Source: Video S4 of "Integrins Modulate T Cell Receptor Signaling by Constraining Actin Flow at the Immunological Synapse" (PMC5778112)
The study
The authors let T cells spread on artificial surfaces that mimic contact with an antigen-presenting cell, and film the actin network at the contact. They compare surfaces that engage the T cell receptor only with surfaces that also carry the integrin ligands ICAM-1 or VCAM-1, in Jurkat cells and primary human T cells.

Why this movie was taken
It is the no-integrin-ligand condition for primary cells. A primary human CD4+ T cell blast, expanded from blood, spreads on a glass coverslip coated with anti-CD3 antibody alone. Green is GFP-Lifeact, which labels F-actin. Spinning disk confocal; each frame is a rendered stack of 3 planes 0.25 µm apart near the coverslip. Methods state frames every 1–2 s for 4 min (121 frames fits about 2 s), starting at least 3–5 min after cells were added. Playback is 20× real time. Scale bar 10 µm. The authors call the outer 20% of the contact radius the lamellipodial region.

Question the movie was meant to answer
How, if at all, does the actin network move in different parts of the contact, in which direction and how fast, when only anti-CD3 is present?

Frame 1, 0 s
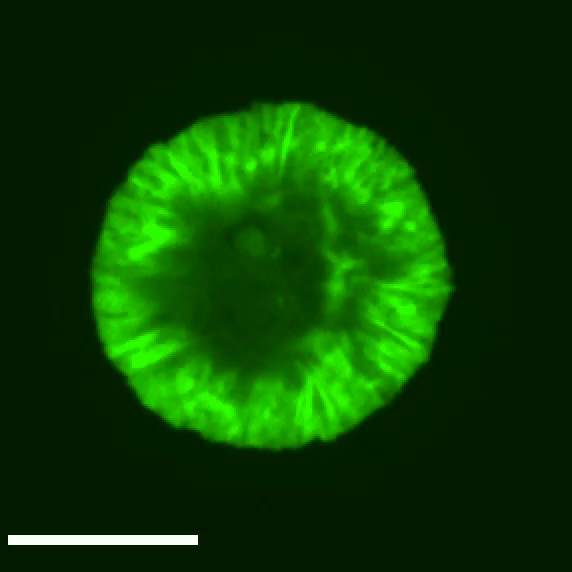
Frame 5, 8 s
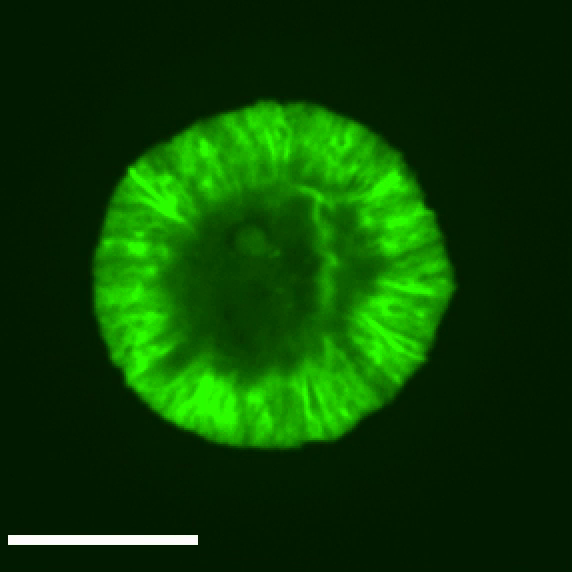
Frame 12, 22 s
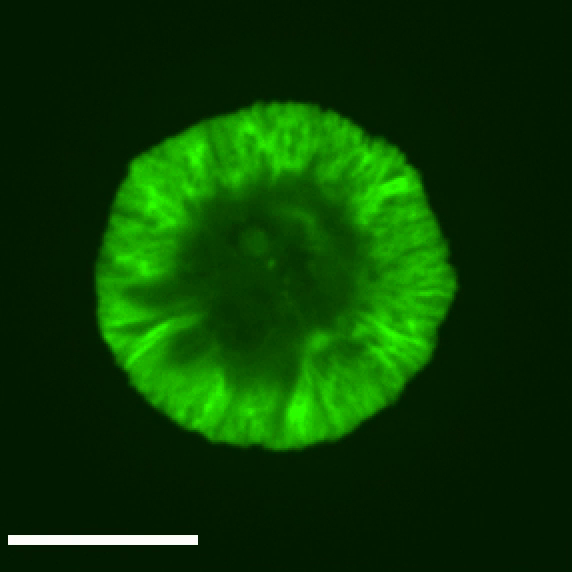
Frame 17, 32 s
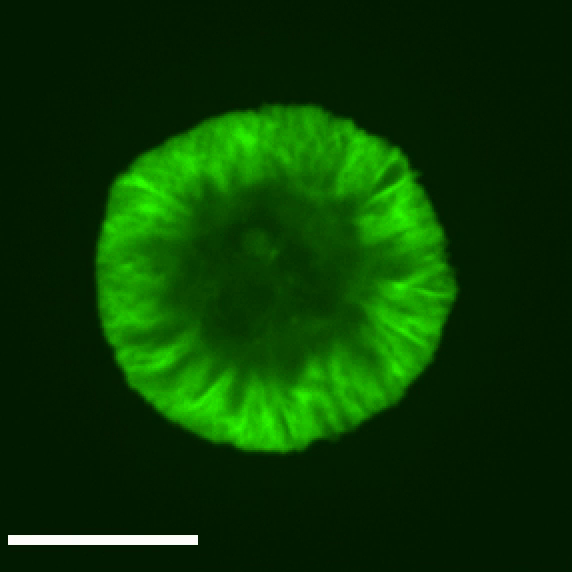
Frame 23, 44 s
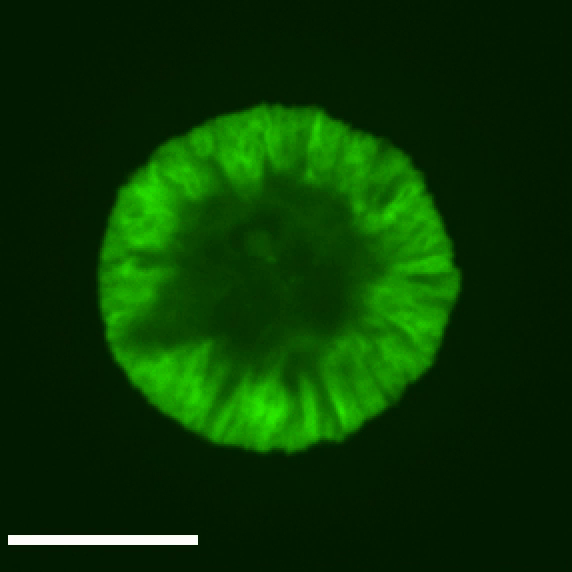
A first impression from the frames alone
Inner strands appear to be shed mainly from one half of an apparently symmetric contact, a possible hidden polarity. The clearest detached strands or bars lie on the strand side and its two neighbouring quadrants: 0-26 s, 26 s, 48-52 s, 88-102 s, 108-110 s, 150-164 s and 192-198 s. The opposite flank shows deep radial clefts and bundles but almost no clear detached strands, apart from a faint line near 108-110 s. The notes said shedding recurs around the contact and mentioned faint fragments on opposite flanks, so this refines that reading and is not certain. The central body is also off-centre. I infer that one half loses its inner network by tangential tearing and the other by radial splitting, perhaps because the centrosome, nucleus or myosin is placed asymmetrically under a uniform stimulus.

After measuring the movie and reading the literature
Inner actin strands peel from one side
In one T cell spread as a nearly round disc on an even coating, the six largest loose strands of the inner actin ring all appeared on the same side during four minutes, while deep notches kept returning at one spot on the opposite side; what causes this was not tested.

Two tests that the wider claim needs could not be run: markers for myosin or centrosome, and more primary cells on anti-CD3 alone. One test came out against it: counting all 25 strand events equally, small fragments included, they are not significantly clustered (p 0.14).

What is seen, in one cell, is this. The six largest strand events all lie on the right side of a nearly round contact, as do 9 of 10 medium or larger ones. Ninety per cent of strand signal falls in that half, though one long event at the start gives about 42% of it. Leaving out the first 20 frames keeps the bias (p 0.011), and its direction stays within about 26 degrees over the three thirds of the movie. A second detector gives the same axis. The result survives moving the origin to the dark centre and holds in sharp and blurred frames. Bright synthetic strands are found on every side; faint ones are missed on every side.

Deep clefts occupy a narrow site rather than a half: one is present at 200-240 degrees in 86 of 121 frames. Shallow clefts have no preferred side, and 276 of 1010 cleft angle-frames lie in the strand half. Strands and clefts are not coupled in time, and strands do not begin next to clefts more often than chance. The idea that one half tears while the other splits is not supported.

Of the six largest strands, four moved inward at about 100-200 nm/s and stalled at about a third of the radius; two were already there and crept. Rim flow differs little around the cell, so the asymmetry belongs to the inner zone. I infer incomplete actomyosin arcs, unevenly built; the cause is untested. Edge sharpness varies on nearly the same axis, in the wrong direction to reveal strands by focus, but a height difference under the cell is not excluded. The cell's shift to the right is probably stage drift, unproven.

Of two other anti-CD3-only movies, both Jurkat, one shows clearly one-sided inner arcs and one a weak bias, and by the same test all six movies are uneven. One-sidedness may be common. The nearest paper opened describes organised and disorganised inner arcs; what is left as new is the repeated side within one cell. The source paper, in the parts read and in Figures 1 and 2, pools flow over angle and does not describe it.

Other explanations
1. Stable cell polarity set by centrosome, nucleus or myosin position: about 20%. Test needed: markers; cannot be run here. For: similar direction in three thirds; strands stall near small puncta right of centre. Against: the round body lies at about 115 deg, off the strand axis.
2. Focus tilt or cell-base height: about 10%. For: edge sharpness varies with angle on nearly the same axis (first harmonic 0.08, sharpest at 198 deg), and more strands are seen in sharper frames (rho 0.46). Against: strands lie on the less sharp side; right/left texture ratio 1.04, uncorrelated with strands (rho 0.01); bias holds in blurred (R 0.68) and sharp frames (0.57). A real height difference is not excluded, as the planes are merged.
3. Slow migration with strands in front: under 5% as sole cause. The outline moves about 1 um right, roughly towards the strands. S5-S7 also move right and down, which suggests stage drift; not settled.
4. Off-centre origin: excluded by re-centring.
5. Chance clustering of few events: about 10-15%; p 0.14 for all 25 events.
Percentages overlap: 1 could underlie the best explanation.

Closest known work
Nearest opened: PMC5560663 (passages): primary mouse T cells, inner-zone actomyosin arcs organised or disorganised with ligand strength. Same: tangential inner arcs, sometimes irregular. Left as new: a repeated angular side for detached strands in one cell over 4 min; the passages read do not map arcs by angle over time.
PMC7049817 (opened, passages): WASP foci and myosin tension keep the synapse symmetric; loss leads to unravelling. Same: in-plane tension and symmetry. Differs: about breaking the contact to resume motility.
PMC12936205 (opened, passages): divergent and wave-like actin flow in primary T cells. Differs: outward movement.
PMC4956410 and PMC9142150: abstracts only. PMC5100289 (formin arcs, in the reference list of PMC7049817): not found in search, not opened, so it may hold a closer case.

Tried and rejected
Whole-half 'tearing versus splitting' switch (no coupling in time or space). Off-centre origin. Detector blind on the left (injection; weak strands are missed on every side, so faint left strands are not excluded). Focus-driven direction. Rim flow speed as cause. Background-texture test for stage drift: uninformative (correlation 0.975 at zero shift fits a camera or codec pattern or a still substrate). Template tracking of the central body: wrong matches in some frames. First strand detector on S5-S7: saturated, no evidence either way.

